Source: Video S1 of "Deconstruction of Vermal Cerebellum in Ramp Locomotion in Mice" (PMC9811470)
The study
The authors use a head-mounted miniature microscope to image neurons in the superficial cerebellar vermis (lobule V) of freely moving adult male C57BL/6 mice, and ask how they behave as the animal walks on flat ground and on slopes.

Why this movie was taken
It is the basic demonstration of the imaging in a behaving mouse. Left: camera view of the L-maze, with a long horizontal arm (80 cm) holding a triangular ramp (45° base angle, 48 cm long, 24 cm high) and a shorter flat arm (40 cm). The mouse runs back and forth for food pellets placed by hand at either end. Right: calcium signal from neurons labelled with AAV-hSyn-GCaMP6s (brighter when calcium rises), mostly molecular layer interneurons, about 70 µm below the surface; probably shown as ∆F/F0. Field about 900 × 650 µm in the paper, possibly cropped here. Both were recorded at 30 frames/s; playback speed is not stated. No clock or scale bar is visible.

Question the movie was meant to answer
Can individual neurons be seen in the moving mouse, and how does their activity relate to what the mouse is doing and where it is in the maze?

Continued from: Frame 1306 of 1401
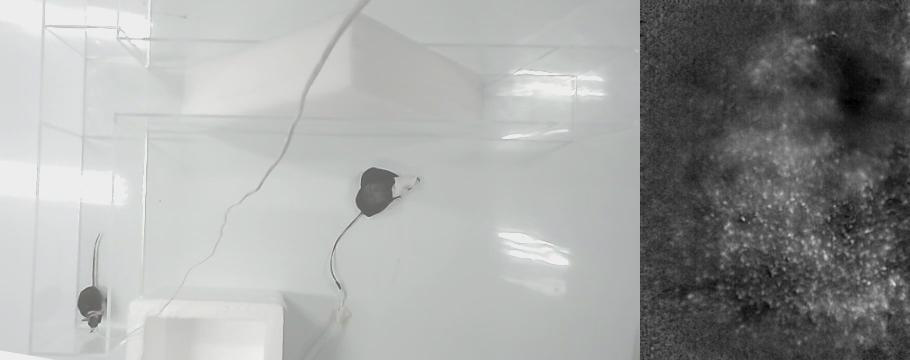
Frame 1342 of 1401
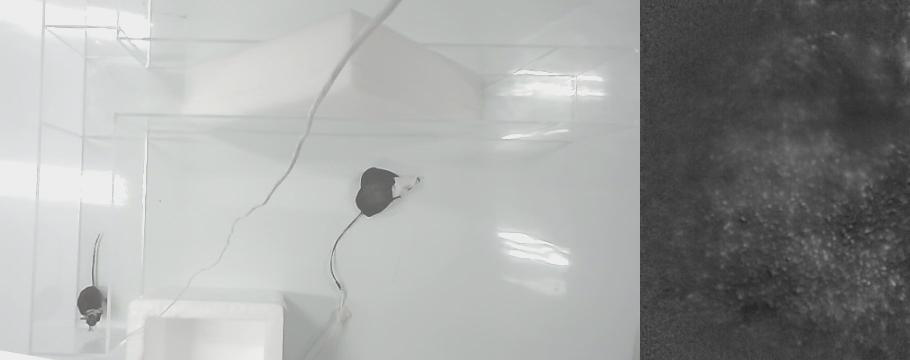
The interneurons sink toward a low-calcium state as the mouse holds its crouch at the feeding end, with no step and only slight head adjustment. Over 36 frames, about 1.2 s if playback is real time, GCaMP6s fades smoothly across the central cell bodies and the group toward the field corner, and no other large group takes over. This closely repeats the stop beyond the ramp, at the opposite end of the maze, so the quietening probably goes with the end of stepping, as parallel-fibre drive falls and residual calcium is cleared.

A small diffuse patch at the field edge, beyond the smooth dark area, brightens early and outlasts the fading cells, much as one there did after the earlier stop. It may be neuropil or interneurons driven by postural or head signals on stopping. However, the dark area lightens fastest at the same time and background grain weakens, so tissue settling back after movement could produce the patch and exaggerate the decline.

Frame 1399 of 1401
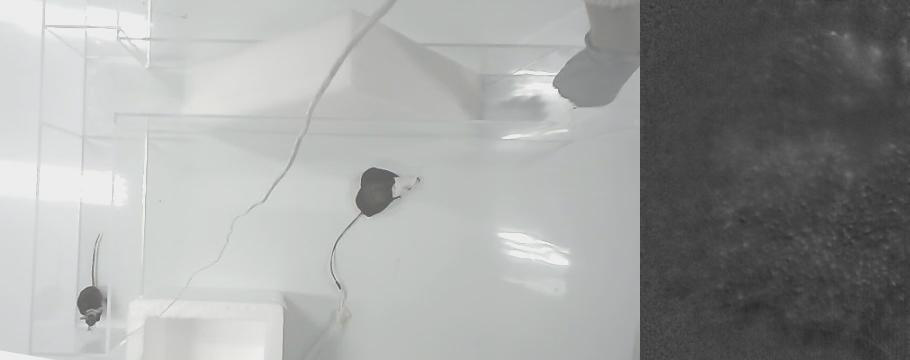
The interneurons complete their return to a low-calcium state while the mouse keeps its crouch at the feeding end, without a step or clear posture change. Over 57 frames, about 1.9 s if playback is real time, GCaMP6s fades across the densely labelled cell bodies. A diffuse band at their margin, probably neuropil, outlasts the individual cells before weakening too. This fits parallel-fibre drive staying low and residual calcium being cleared.

Against this decline, a different patch from the one at the extreme edge brightens, peaks late and only then begins to dim. It occupies the tissue that was the smooth dark area during locomotion. The same tissue also turned bright during the crouch beyond the ramp, so the reversal probably goes with the stationary state, through postural or jaw signals or release from inhibition, rather than with one place. Slow tissue settling or a blood-volume change remains possible.

The experimenter's hand visits the far end of the long arm, probably leaving a pellet. The patch was already emerging when the hand appeared, and neither the mouse nor the main cell population visibly responds, so arousal by the hand looks unlikely to drive broad recruitment here.

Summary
Interneurons of vermal lobule V probably turn parallel-fibre reports of limb and body movement into inhibition that times Purkinje output. Neither those inputs nor Purkinje cells were imaged, so this circuit is known from other work. Times assume real-time playback at 30 frames/s.

Calcium was low while the mouse crouched in the short arm (0–5 s), then rose broadly as it stretched out, turned and ran to the corner (about 5–9 s). It eased slightly at the foot of the ramp, climbed during ascent and stayed high over the crest and through descent (11–14 s), with the balance among groups switching at the crest. After the mouse stopped, the cells quietened over several seconds (15–21 s). Local activity and two broader bouts followed without a step (21–32 s). The return repeated the main sequence in reverse: turn, pause, climb, crest and descent (33–40 s). The central cells then eased to a steady level through the corner and short-arm run (40–43 s), and fell quiet after the stop (43–47 s).

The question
The movie answers partly. Many cell-sized spots keep their positions and remain distinguishable as the mouse moves (frames 382, 1129), so imaging cells during behaviour clearly works, although single-cell traces are not shown.

Activity follows action: it was high in runs, climbs and descents (310, 382, 1081, 1171, 1222) and low in sustained crouches at both ends (1, 628, 1399). This agrees with interneurons in head-fixed mice, which are quiet at rest and active in locomotion (PMC3411825, PMC7220378). Place is not excluded: the central cells were about equally bright around the corner in both directions. They were brighter on the ramp than on the flat runs in both crossings, but slope tuning is unproven, because effort, posture and focus change together. Movement is not a complete explanation, since cells also brightened during a crouch (892). Grain in the cell-free margin swings nearly in proportion to the cells, so brightness cannot be read as the size of the calcium change.

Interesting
1. Tipping over the crest shifted signal between the same areas in opposite headings, within about 0.4 s (382, 1129). Interneuron subsets may encode pitch or limb loading, but cell-free areas changed in the same step, so tilt of the brain or focal plane could contribute. Confidence: high that it recurs, low for coding. Test: many crossings with head-mounted inertial sensing, limb tracking and a calcium-insensitive red reference.

2. A smooth area was darkest during locomotion and among the brightest tissue in both long crouches (382, 628, 1129, 1399). It moved opposite to the cells, with no clear lag. That fits focus or linked inhibition better than a slow blood-volume response, though even GFP fluorescence changes at locomotion onset in cortex (PMC12119086). Confidence: high that it reverses, low on cause. Test: label vessels, image at a haemoglobin-sensitive wavelength and compare with GFP-only mice.

3. A separate patch at the extreme field edge was brightest in descents and outlasted the cells after two stops (511, 1342). It could be neuropil driven by posture, or tissue settling. Confidence: low. Test: add the red reference and record neck and jaw muscle activity.

